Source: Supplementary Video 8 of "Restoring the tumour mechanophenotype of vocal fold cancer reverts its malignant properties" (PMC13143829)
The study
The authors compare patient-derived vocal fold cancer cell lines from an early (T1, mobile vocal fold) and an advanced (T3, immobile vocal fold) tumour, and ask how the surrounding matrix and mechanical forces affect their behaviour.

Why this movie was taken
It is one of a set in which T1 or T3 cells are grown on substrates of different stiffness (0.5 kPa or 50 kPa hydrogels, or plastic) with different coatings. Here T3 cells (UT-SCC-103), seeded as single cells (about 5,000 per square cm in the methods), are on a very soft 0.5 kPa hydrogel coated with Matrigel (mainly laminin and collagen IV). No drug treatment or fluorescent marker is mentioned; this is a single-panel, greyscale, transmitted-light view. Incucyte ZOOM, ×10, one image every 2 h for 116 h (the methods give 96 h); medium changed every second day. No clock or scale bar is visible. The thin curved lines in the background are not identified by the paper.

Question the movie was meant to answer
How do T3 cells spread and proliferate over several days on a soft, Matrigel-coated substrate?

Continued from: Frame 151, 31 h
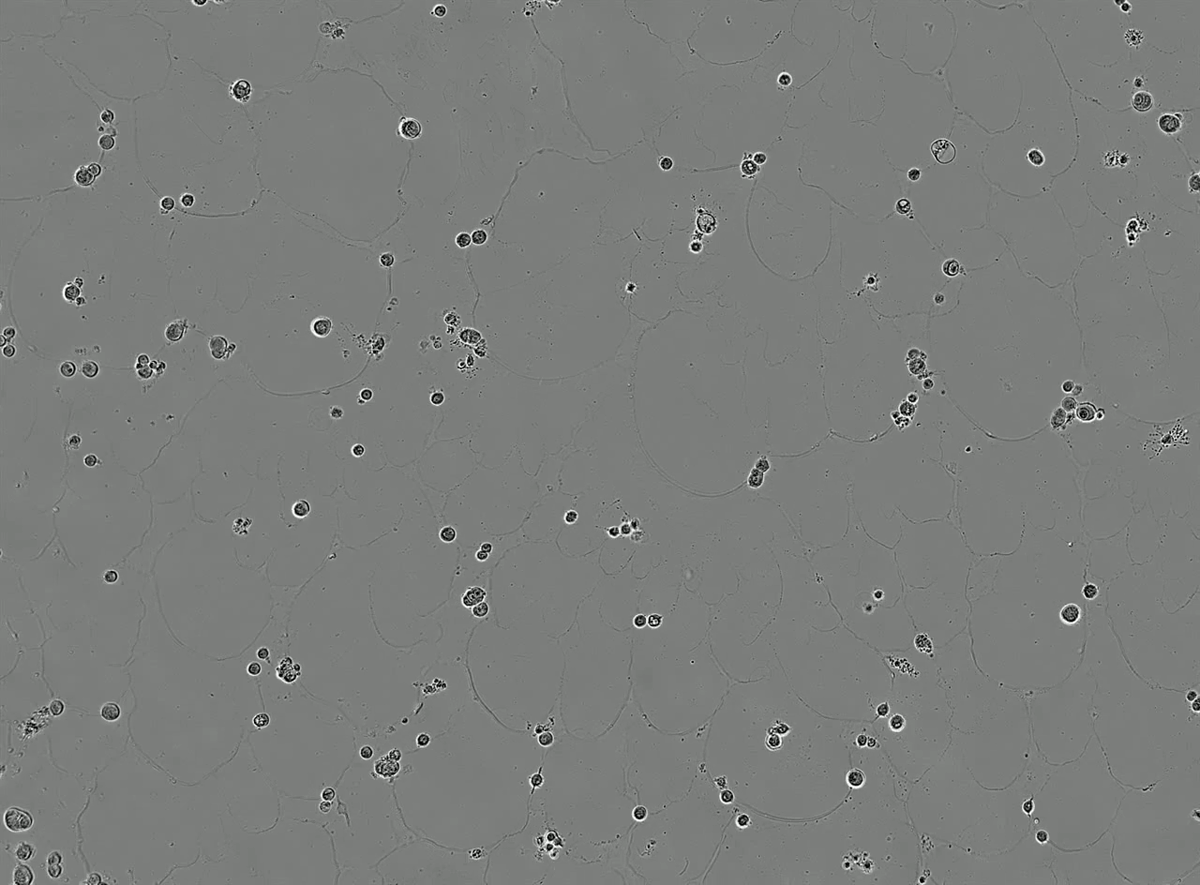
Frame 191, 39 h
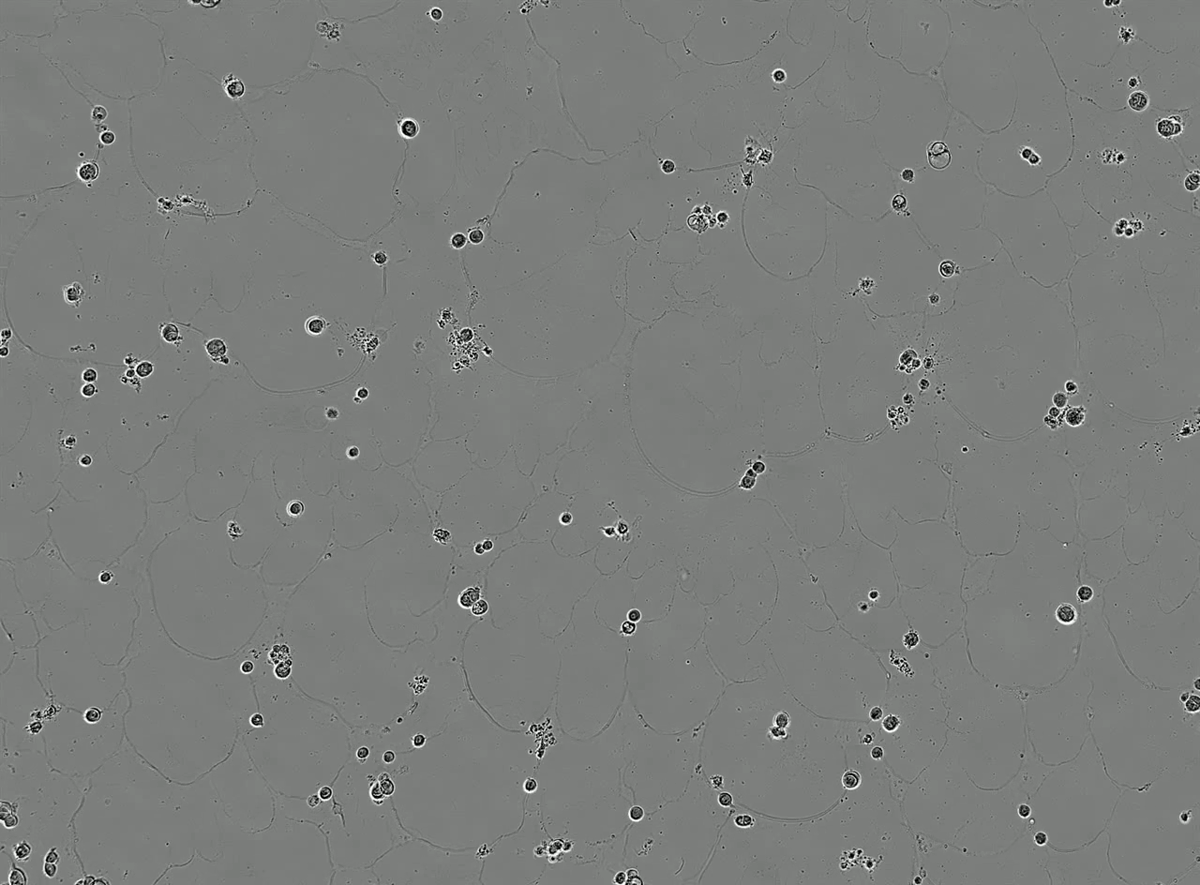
The T3 population still loses cells with no convincing division to offset it, and death now reaches the survivors of earlier losses. At lower left, the intact neighbour of the cell that fragmented earlier stays smooth to 35 h and is beads by 37 h. A pair on an upper-left curved line is granules by 39 h, and an isolated cell left of centre goes from smooth to fragmented between 37 and 39 h. In the right-hand group a star-shaped cell with long radiating processes appears at 37 h and is granules by 39 h, so these look like tethers left by a shrinking cell, not spreading.

Apparent divisions here are better read as old pairs reopening. The isolated upper-right body that elongates into two touching cells by 37 h was already two-lobed at 12 h. The lower-left body that is two-lobed at 33 h and round again by 35 h probably contains the pair seen from 4 h.

Survivors keep compacting, with the upper-left pair now a single rounded body. Low in the field, a spindle on a curved line that was first two-pointed at 2 h, and regained both points by 20 h, rounds up by 35 h, so even line-guided polarity eventually fails.

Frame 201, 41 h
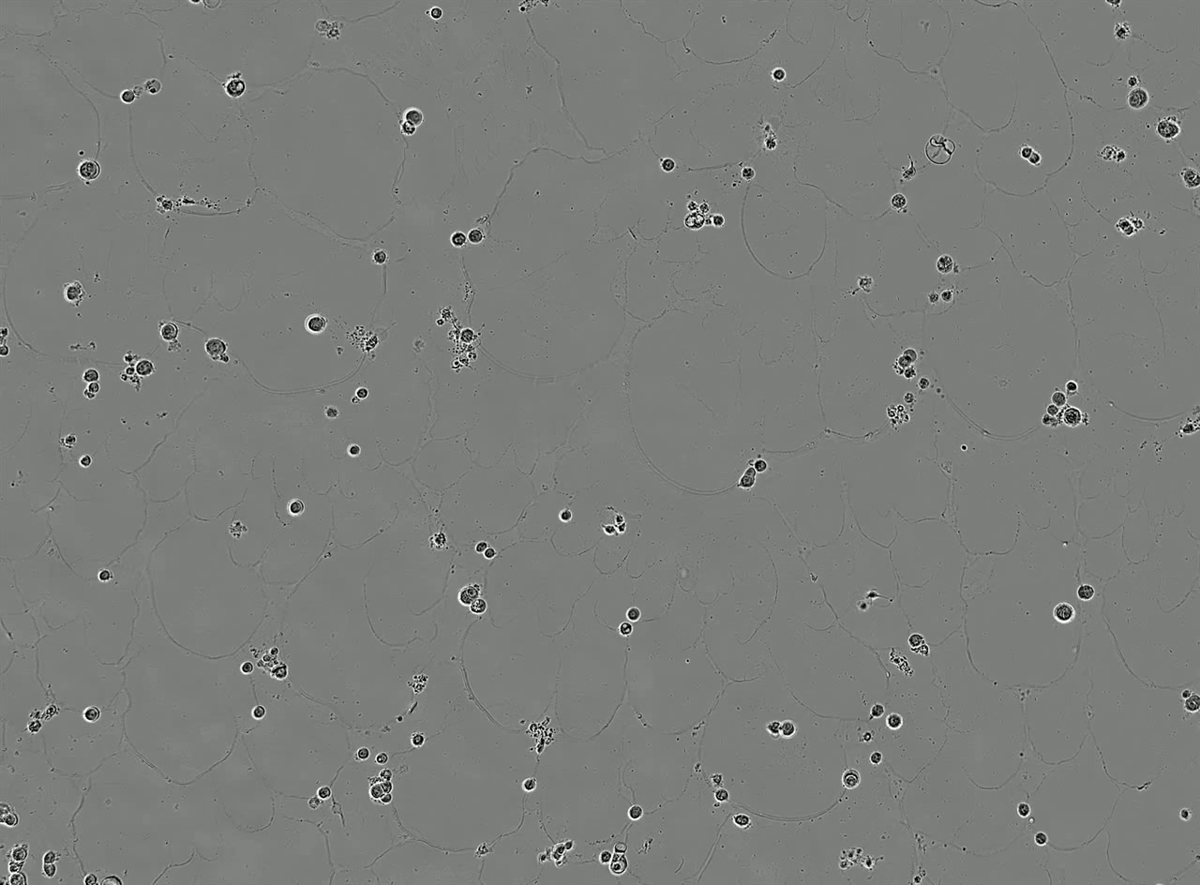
The T3 cells still hold to one another only loosely, and death continues to thin both groups and isolated cells. At lower left, a compact cluster has come apart into scattered beads around one remaining large cell, and near the centre a small pair is now three shrunken bodies. A smooth lone cell below the pale swollen body is a ragged remnant after 2 h. This again resembles apoptosis, probably from poor anchorage, though the cause is unproven.

The swollen body keeps a closed rim and continues to enlarge, about a quarter wider than at 24 h. Its interior is divided by thin curved partitions, as it has been since the first day, so it is better read as a set of vacuoles slowly filling than as contents that have just collapsed.

One large upper-left cell is now two touching cells, a possible division or an overlying neighbour coming into view. A nearby pair has moved two to three diameters and loosened, and could be crawling or passively carried. A small lower-right cell has become spiky, but shrinkage fits as well as protrusion. No lamella forms.

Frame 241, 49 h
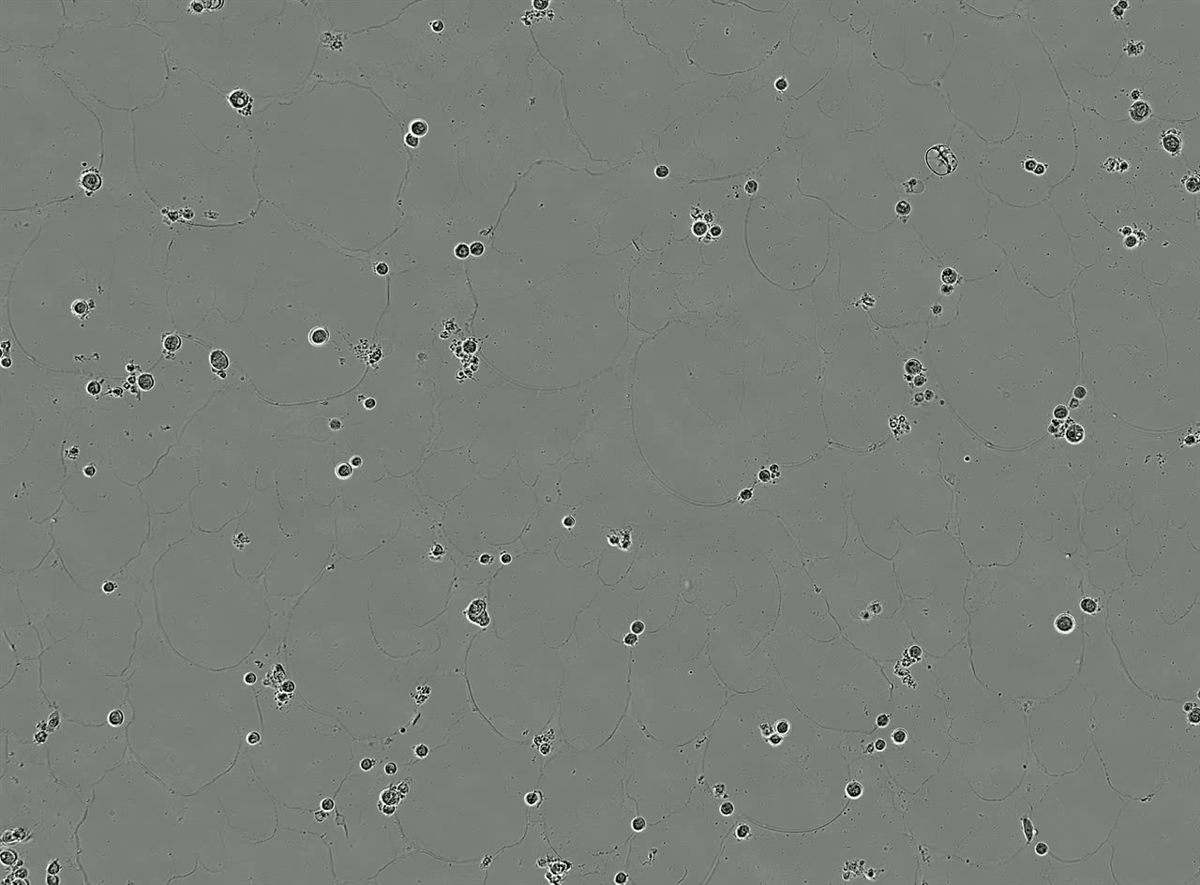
The T3 cells still find partners without securing the substrate, and one elongation now lasts. Left of centre, a smooth cell leaves its place after 47 h and is probably the one touching a formerly lone neighbour about three diameters away at 49 h, so this new pair looks like joining, not division. That abrupt jump could be crawling, but loose attachment with fluid drift fits too. A small cell at centre right similarly joins a larger neighbour by 45 h.

Adhesions also fail: beside a central curved line a compact row splits by 45 h, and granular material shifts along the line, then lies beside a surviving cell again.

At lower right, a round cell becomes spindle shaped by 45 h and stays so through 49 h. Integrin anchorage may be holding it, though deformation of a dying cell is possible.

The ragged remnant below the still-unruptured swollen body gains a pale vesicle by 47 h, suggesting late membrane failure after apoptosis. I see no convincing division.

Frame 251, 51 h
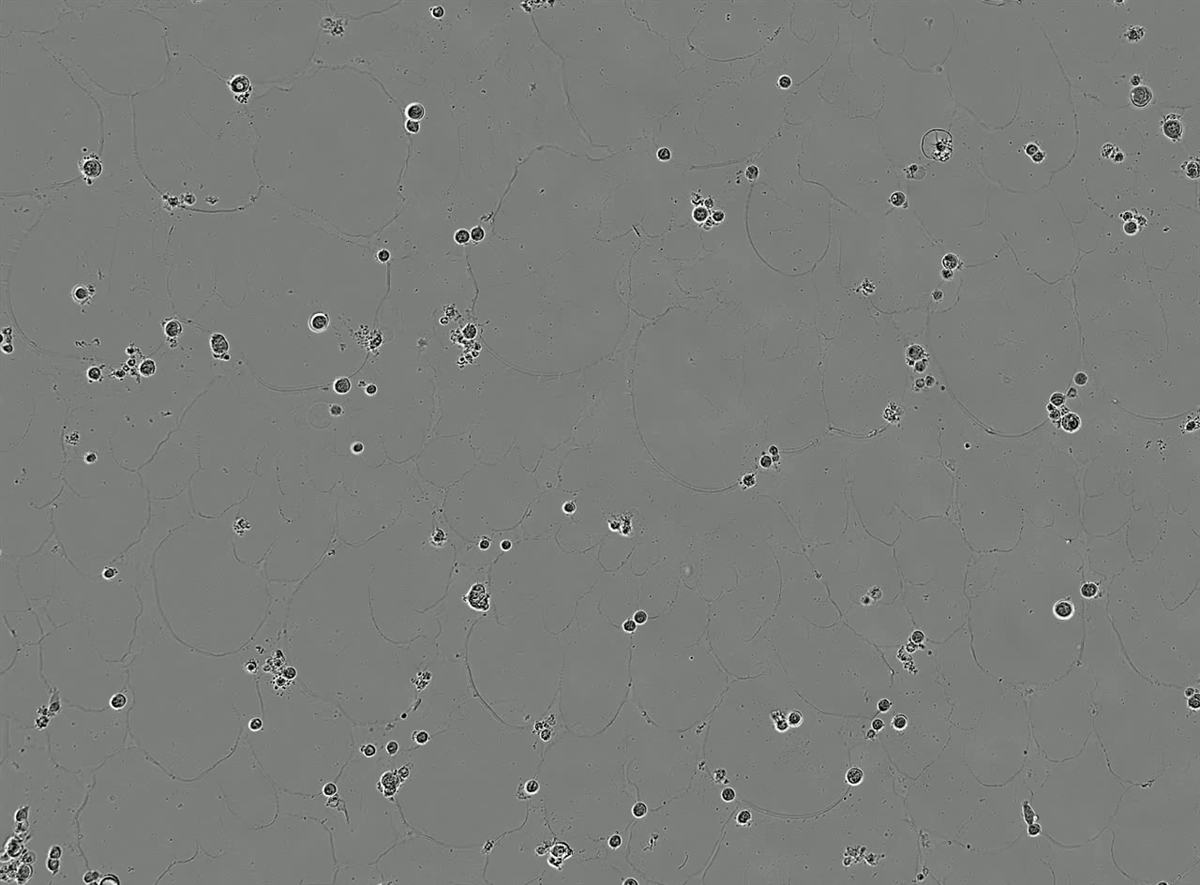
The T3 cells remain weakly anchored, and the partnership formed left of centre by 49 h has already broken. Its larger member is gone and a similar smooth cell now sits about four diameters further on, at the curved line. If it is the same cell, it has travelled about seven diameters from its 47 h position in two jumps, away from its start each time, and has stopped at the line. Rapid rounded-cell migration is possible, but no lamella is visible, so loose attachment and fluid drift fit as well. The field as a whole also shifted slightly, so small shared displacements say nothing about motility.

The swollen body holds a granular heap against one side of a still intact rim; its inner partitions probably rearrange or move through focus. A small remnant near the broken pair has a large pale vesicle, probably a membrane blister that fills as volume control is lost.

The lower-right spindle keeps its smooth, tapered outline and now touches its round neighbour. Lasting from 45 h to now, it supports real anchorage there better than the brief points seen elsewhere. No clear division is visible.

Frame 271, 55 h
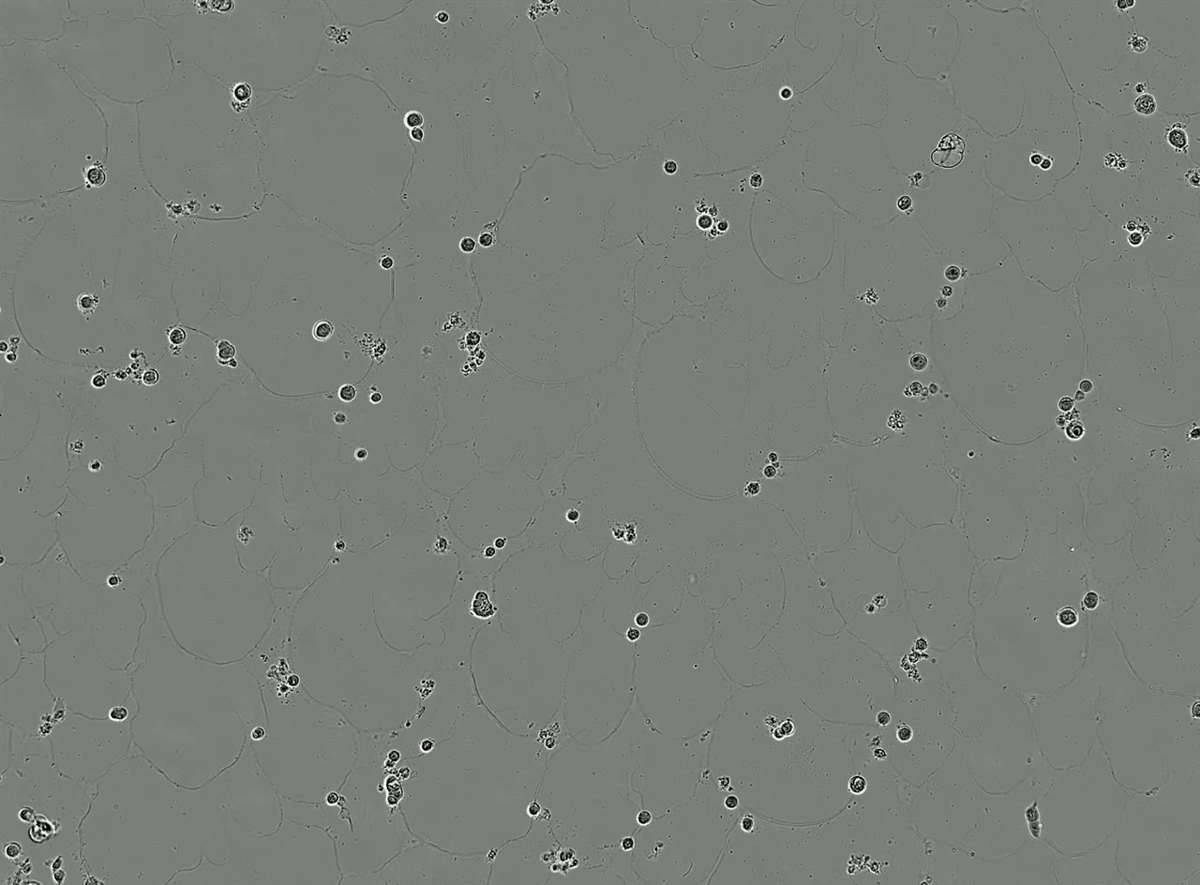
The T3 cells still exchange partners with little spreading. Left of centre, two neighbours close on each other by 53 h and remain touching; they are the pair that opened there by 31 h, so the contact has parted and re-formed. A pair nearer the centre opens a small gap by 55 h. Cadherin contacts probably form whenever cells meet but are easily lost, and slight field drift cannot explain changes in spacing between neighbours.

The lower-right spindle and its neighbour are the exception: by 55 h both are elongated and joined end to end in one smooth, low-rimmed, two-lobed body lying between the curved lines. This makes integrin anchorage there more likely, probably helped by the lines and by the cells' own contact.

Groups also break down: near the bottom edge a bright-rimmed clump becomes several small bodies, and a trio at upper right is granular by 55 h, consistent with apoptosis. The swollen body shows curved inner partitions again, probably membranes between vacuoles inside an intact rim.

One round body at lower left becomes two-lobed from 53 h. It probably holds the pair seen there from 4 h, so reopening is likelier than new division.

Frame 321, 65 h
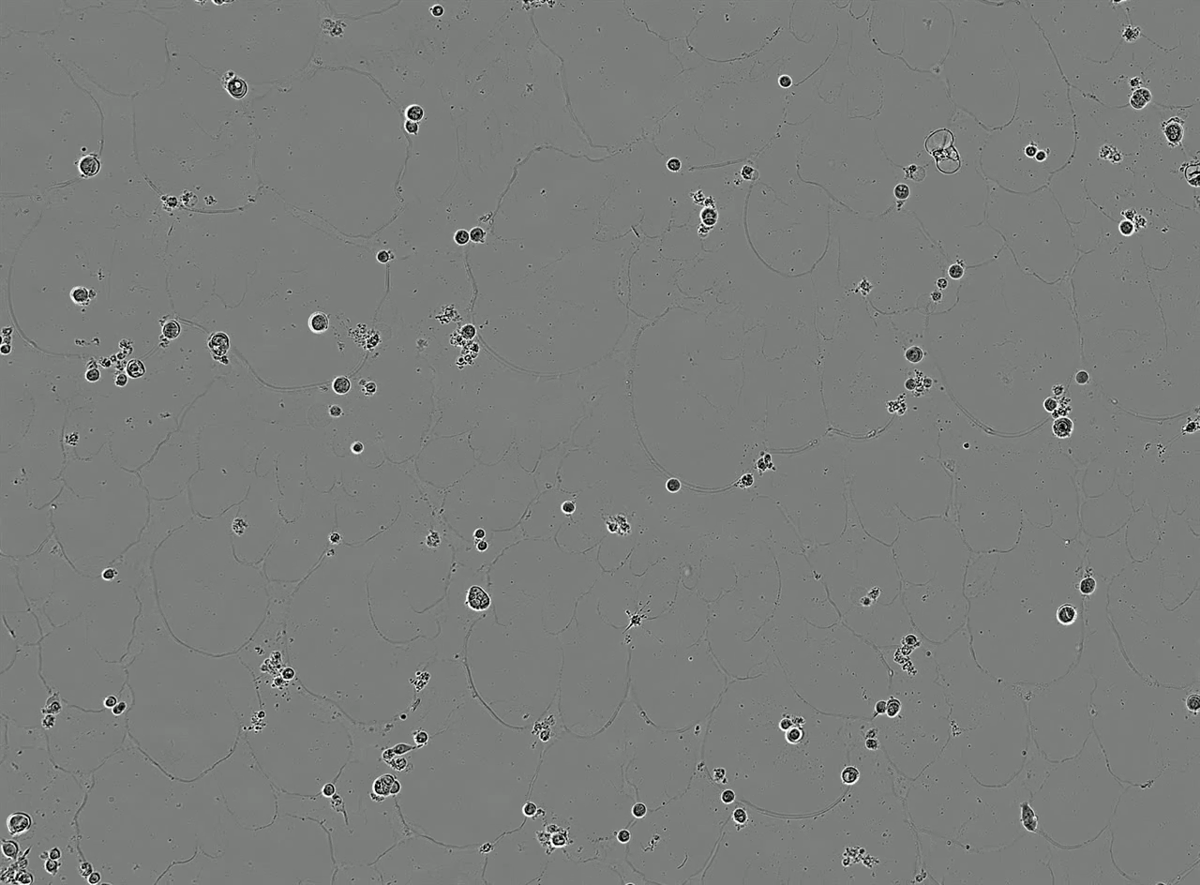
The T3 cells still fail to spread as a population, and the most striking new shape is probably a dying cell. Near the centre, a touching pair has separated by 60 h. One member probably moves nearly ten diameters in two jumps to a curved line, where it stays from 62 h; drift or rapid rounded-cell migration would fit. In the same 2 h step its partner becomes star-shaped, with thin radiating projections and a core smaller than the cell was. Actin-driven protrusion is possible, but cells rounding off a surface also leave retraction fibres behind (PMC10165398), and the shrunken core favours that.

Survivors keep compacting: left of centre, a three-lobed aggregate is now one smooth-edged body. At right, contact is lost in one group by 63 h, while two lower cells touch by 65 h. The lower-right elongated pair keeps its smooth outline. Death continues, with a small lower-left cell granular by 58 h and formerly smooth cells near the central arc now ragged.

The two-lobed lower-left body now shows two small cells, most likely the pair from 4 h parting rather than a fresh division. The swollen body has become bubble-like compartments, consistent with vesiculating membranes in a dying cell.

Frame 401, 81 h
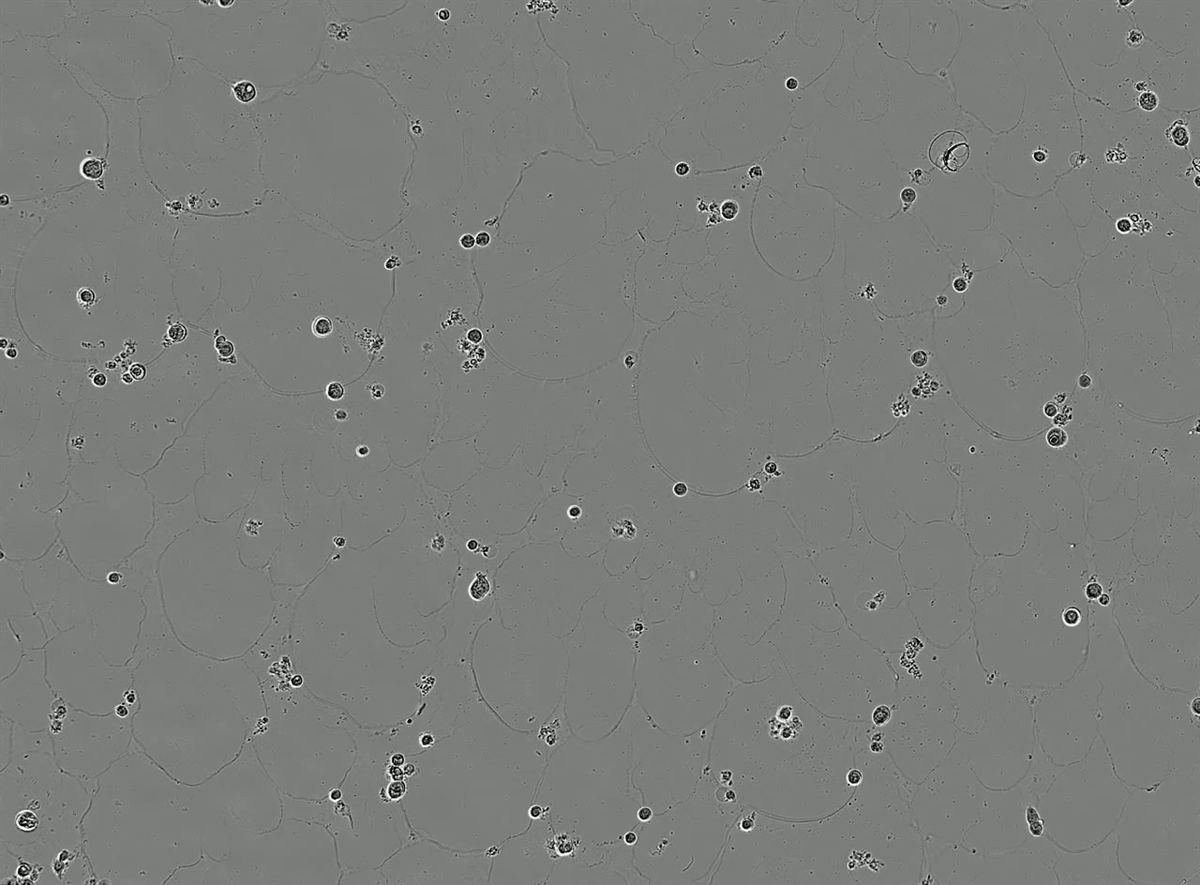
The T3 cells still have almost no durable foothold, and what looked like spreading was part of dying. The star-shaped cell near the centre has lost its radiating projections by 67 h, when a pale vesicle appears beside it, and is a small granular remnant at 81 h. Lower in the field, right of centre, a smooth cell repeats this: star-shaped at 73 h, small and vesicle-bearing by 77-79 h. Such processes are therefore probably retraction tethers rather than actin-driven spreading.

Loss takes other forms too. At upper left, a rounded cell on a curved line collapses into a ragged body between 68 and 71 h, as in apoptosis. Above it, a touching pair disappears between 71 and 73 h, leaving only a tiny ringed remnant. Such clean loss suggests detachment, perhaps aided by fluid movement.

Cells still meet: at lower right, a pair merges into one outline by 68 h, through compaction or overlap. A small cell now beside a still large neighbour at far right probably arrived, though unequal division is possible. The swollen body, about twice as wide as at 24 h, shows two or three compartments within one rim. Only the elongated lower-right pair keeps a tapered outline. No convincing division appears.

